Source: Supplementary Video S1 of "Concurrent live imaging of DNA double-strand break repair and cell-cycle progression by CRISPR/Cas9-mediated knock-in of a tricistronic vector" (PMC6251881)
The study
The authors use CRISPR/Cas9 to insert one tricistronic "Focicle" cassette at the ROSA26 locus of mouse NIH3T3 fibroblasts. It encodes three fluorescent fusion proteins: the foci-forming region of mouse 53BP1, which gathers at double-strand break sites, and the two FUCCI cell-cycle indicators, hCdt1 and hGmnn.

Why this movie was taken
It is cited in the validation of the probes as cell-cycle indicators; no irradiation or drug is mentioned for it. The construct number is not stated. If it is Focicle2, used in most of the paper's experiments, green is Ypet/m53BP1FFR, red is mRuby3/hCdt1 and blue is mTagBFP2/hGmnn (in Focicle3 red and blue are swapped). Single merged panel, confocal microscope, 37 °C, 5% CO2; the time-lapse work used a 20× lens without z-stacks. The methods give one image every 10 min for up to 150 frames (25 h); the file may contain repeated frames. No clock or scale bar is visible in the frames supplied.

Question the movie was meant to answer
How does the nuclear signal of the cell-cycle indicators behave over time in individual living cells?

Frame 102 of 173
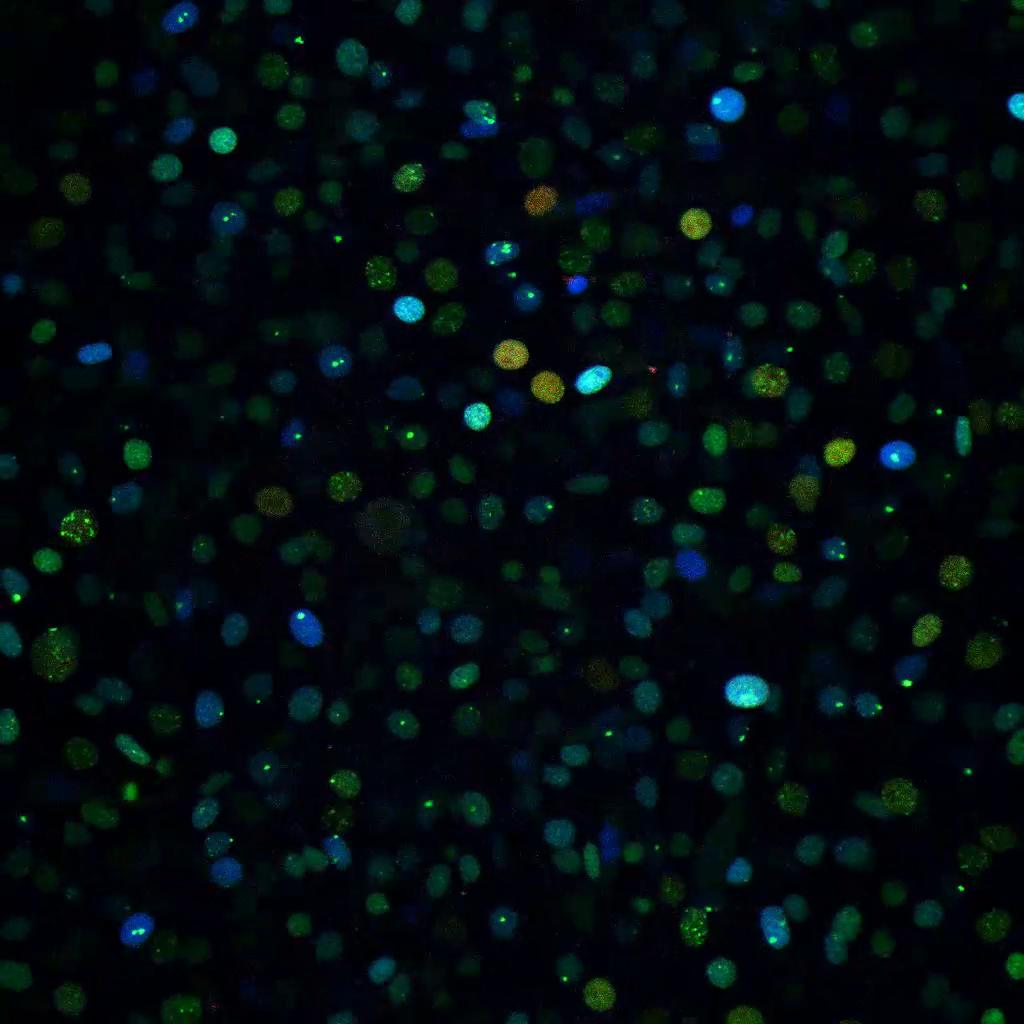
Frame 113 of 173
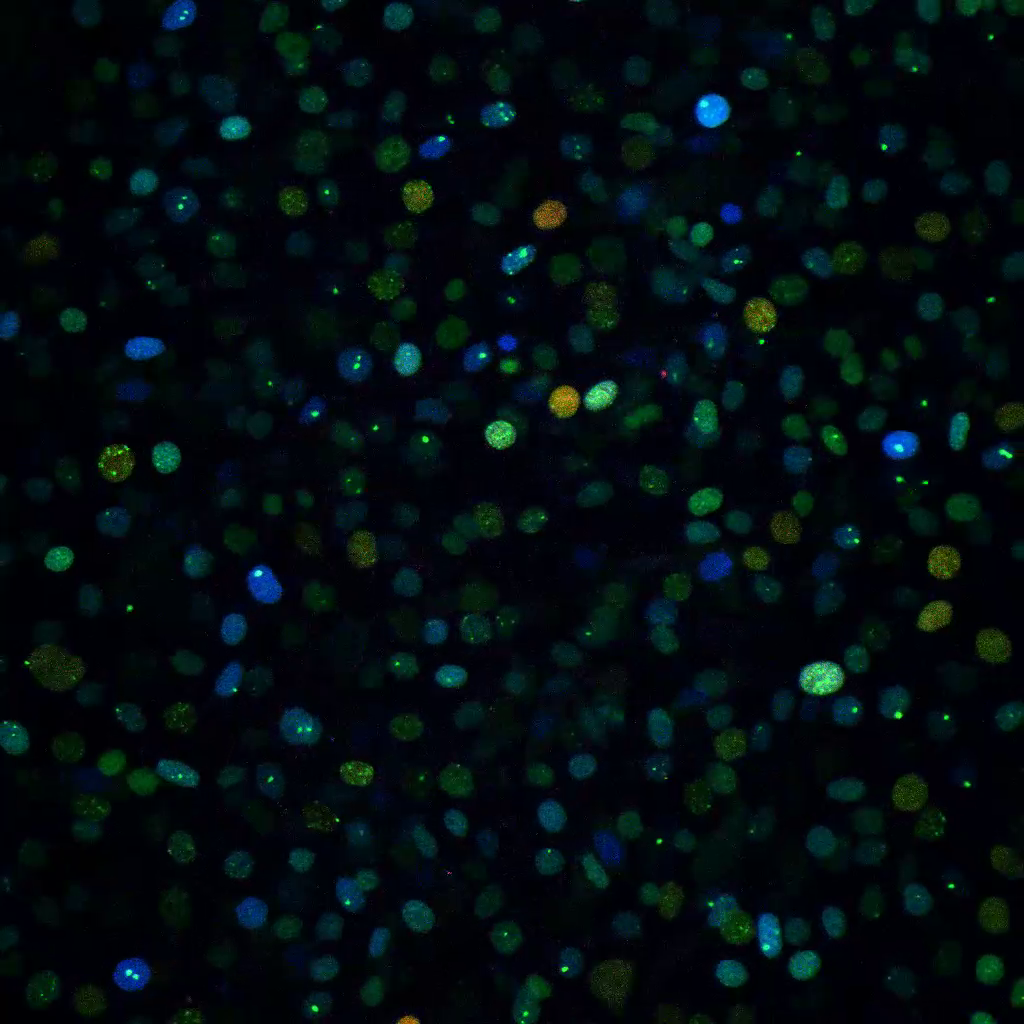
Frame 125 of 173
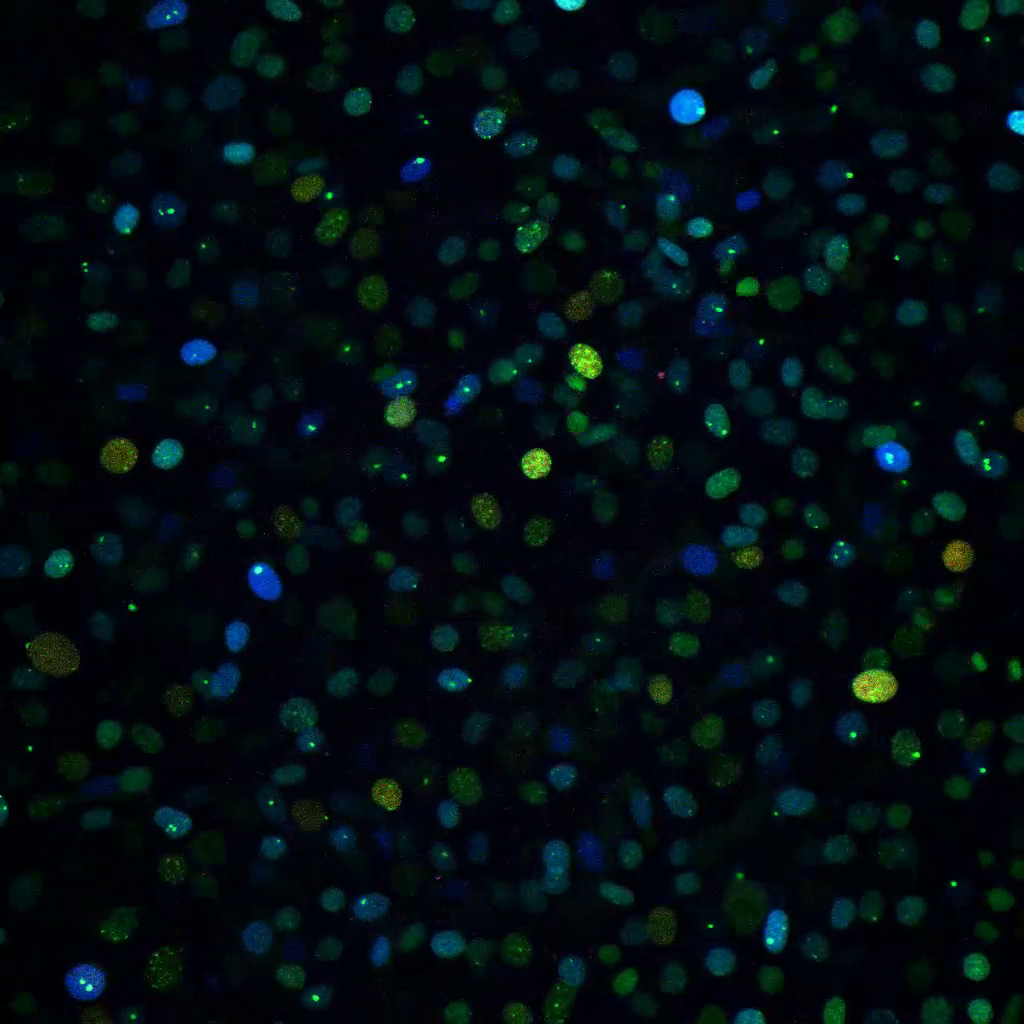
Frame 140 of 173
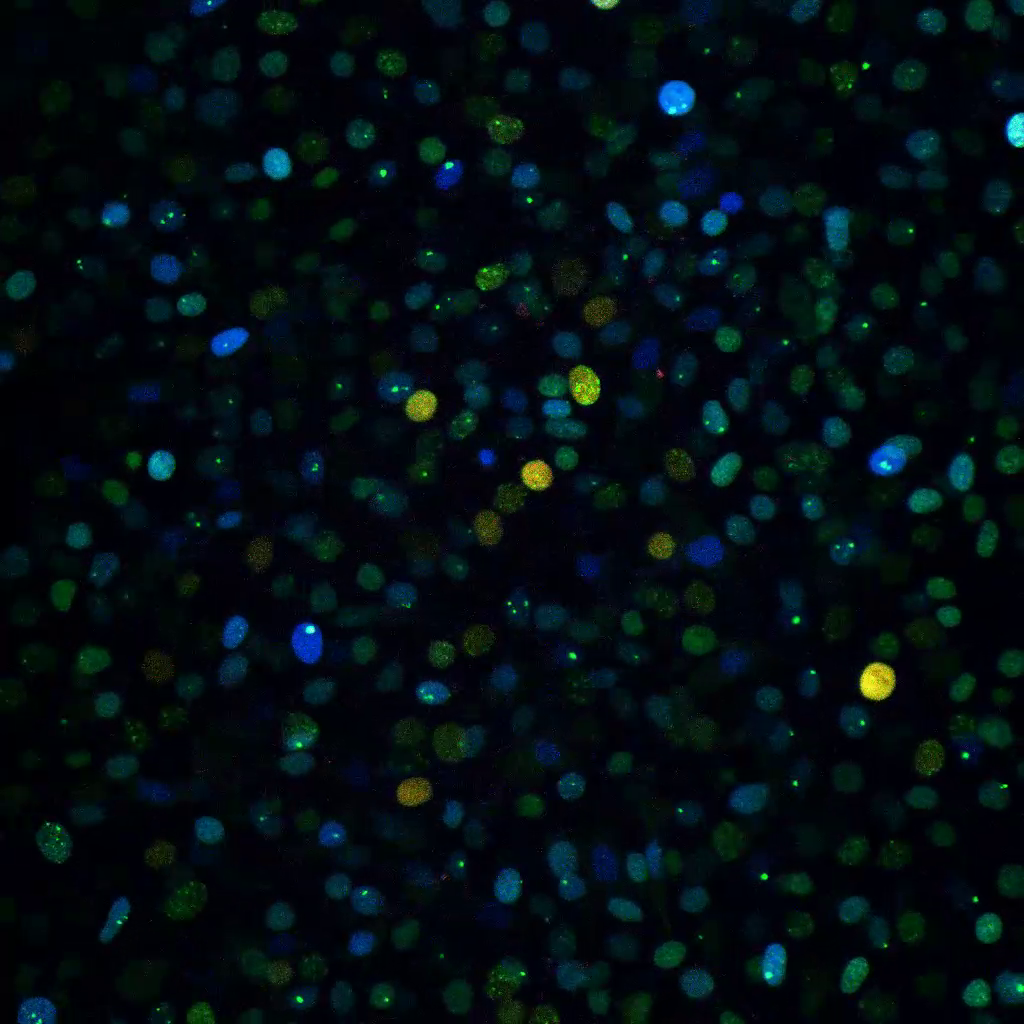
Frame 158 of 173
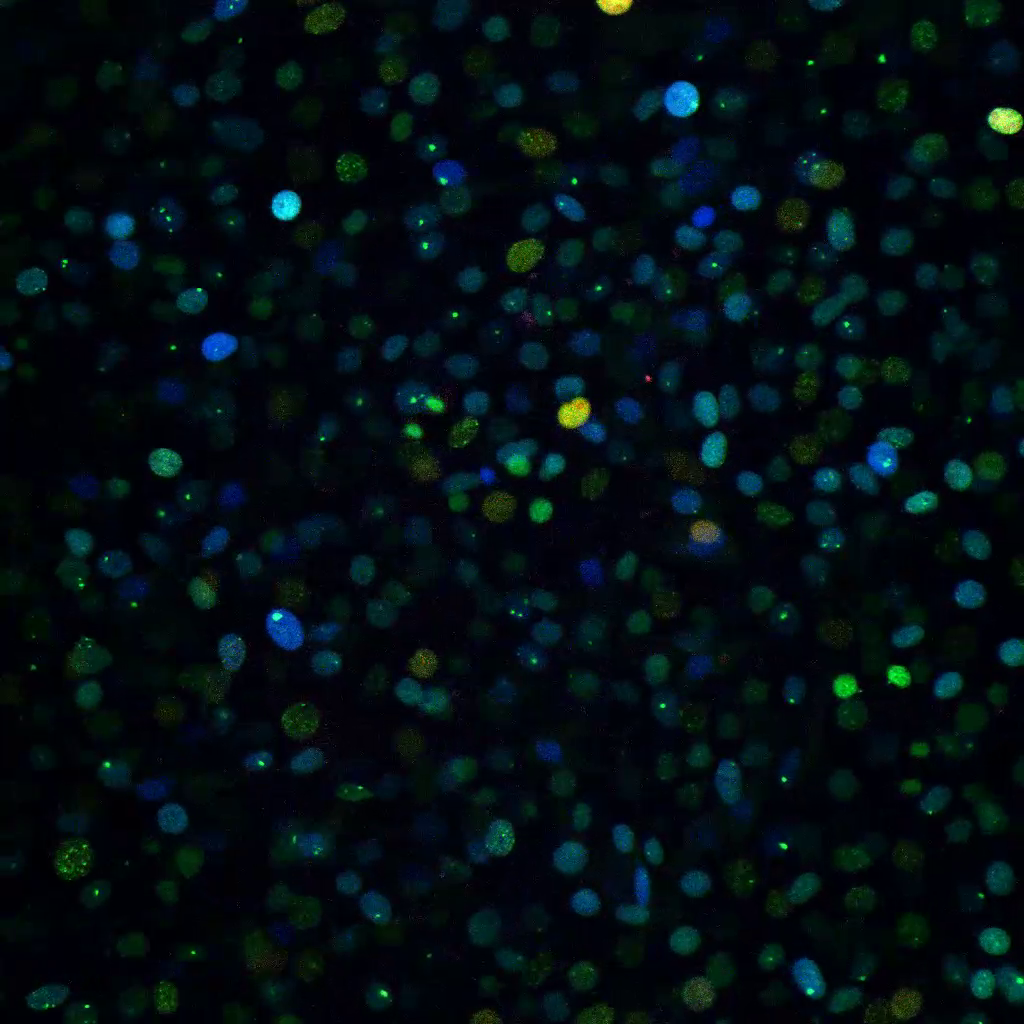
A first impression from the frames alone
A long-lived 53BP1 focus appears to fade as its nucleus starts losing Cdt1. Seen: the left-hand nucleus keeps one large focus at its edge for hours while migrating (about frames 99-158). Between about 158 and 173 its Cdt1 signal pales, the nucleus becomes mottled with 53BP1, and the single focus is no longer dominant. The top nucleus also pales and becomes mottled at the end. Note 15 stops at persistence, and note 16 does not link the paling to focus loss. Known: 53BP1 bodies in other cells are described as dissolving when cells enter S phase. Inference: the large focus may be a G1 compartment released at the G1/S switch, visible here in an unperturbed cell with both readouts. Focus drift could mimic this, and Geminin gain is not yet strong.

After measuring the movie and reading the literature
Large 53BP1 spots fade around S-phase entry
In 18 of 18 hand-checked undamaged mouse fibroblast nuclei, a large DNA-damage-protein spot carried through G1 shrank as the cell lost its G1 marker and began to gain its S/G2 marker, as already described for 53BP1 nuclear bodies in human cells.

The tests that would settle this, other focal planes and a true S-phase marker, cannot be run on this movie. What follows is what one plane and two cell-cycle colours can show.

The first reader named two nuclei; one follows the proposed link. In the left-hand nucleus the polar focus is saturated for hours. From about frame 159 it shrinks while Cdt1 falls and Geminin first rises: focus excess drops 63%, Cdt1 28%, and nucleoplasmic 53BP1 brightens slightly and becomes mottled. The focus is not gone; at the last frame it is still the brightest object, splitting in two. The top nucleus also switches, but its focus dropped beforehand and stayed flat while Cdt1 fell.

The wider field is more persuasive. Automatic tracking gave 25 switching nuclei that had carried a large focus. I looked at each and dropped seven for swapped identity, a neighbour's focus, blur, many-foci patterns, or being the top nucleus. In all 18 remaining, the focus lost at least 40% of its excess signal, to a median 17%; 16 of 18 lost more than half. Nuclei with steady Cdt1 kept a median 77%, though 8 of 29 also lost more than half, so foci can be lost, or leave the plane, without a switch. In identical late frames, 7 of 10 foci halved where Cdt1 was falling and 2 of 23 where it was steady. A measure without a focus threshold, on all 25, agrees.

The order matters for interpretation. Shortly before the switch the focus was further reduced than Cdt1 in 15 of 18 nuclei. The bodies are therefore not simply held until the switch and then released; shrinkage may begin in late G1. Repair, replication-coupled removal and reporter redistribution are not separated here. The irradiated movie cannot test the point, offering one usable nucleus.

All four figures of the paper were viewed. Fig 4B reports a related pooled fall in large foci as Geminin-positive cells lose Cdt1; single-nucleus G1 bodies are not analysed, in the text or in the supplement passages searched.

The biology is known. The nearest paper I opened, a live study of unperturbed human RPE1 cells, found 81% of focus-bearing G1 cells shrinking their foci before S phase, and reviews describe dissolution during S phase. What remains is a mouse-fibroblast illustration in 18 nuclei with both FUCCI colours.

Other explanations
1. Focus drift or rotation: about 8% as main cause, a likely contributor in single nuclei (180 and 65 look blurred; the left nucleus rotates). For: single plane; 8/29 steady controls halve. Against: steady edge sharpness and rising nucleoplasm in the left nucleus; 2/23 versus 7/10 in the same frames. Direct test (z-stack) cannot be run.

2. Ordinary repair in late G1, before replication: about 35% as a substantial part. For: focus leads Cdt1 in 15/18, and 8/29 controls lose foci without a switch. Against: most steady-Cdt1 foci persist. Needs PCNA or EdU; cannot be run.

3. Bleaching, display scaling, regression to the mean: about 2%. Controls chosen by the same prior-focus rule do not fall alike.

4. Threshold or segmentation artefact: about 3%. Threshold-free contrast agrees; hand-checked set agrees.

5. Reporter titrated onto replicating chromatin while endogenous 53BP1 stays: about 10%. Against: reporter and endogenous foci coincide in Fig 2A, but only in fixed irradiated cells. Not testable in this time-lapse.

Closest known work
Nearest: PMC5364389 (opened), Barr 2017, live unperturbed hTert-RPE1 with mRuby-PCNA and 53BP1-GFP. In 81% (48/59) of G1 cells with foci the foci start to shrink before S phase. Same event and same slight lead; differs in species, marker and full-length reporter.

PMC7601121 (opened), review of Lukas 2011 and Spies 2019: G1 bodies decline from early/mid S, dissolve rapidly in late S, and mostly persist in arrested G1 cells; a minimal 53BP1 focus-forming region was also used.

PMC5751214 (opened), review: bodies progressively disappear during replication, mostly early S, perhaps through H4K20me2 dilution.

PMC8046418 (opened for passages; only references returned; abstract): 53BP1 recruits poorly to replicated chromatin.

PMC12268688 (opened for passages): human Focicle follow-up; not reported in the passages read.

Originals of Lukas 2011 and Spies 2019 not opened. Left as new: only the mouse NIH3T3/FUCCI single-cell alignment.

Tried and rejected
- Top nucleus as a second example: rejected, its focus fell before Cdt1 and was then flat.
- "25 of 25": rejected as the headline. Hand check removed 7, leaving 18; the result did not change.
- S2 with S1's colour code gave zero events because channels appear swapped; rerun with Geminin in blue gave too few cells.
- A strict rule that foci persist until the switch: rejected, 8/29 steady-Cdt1 control tracks halved and 2/23 in the same-frame test.
- Exact simultaneity: rejected, focus tends to lead.

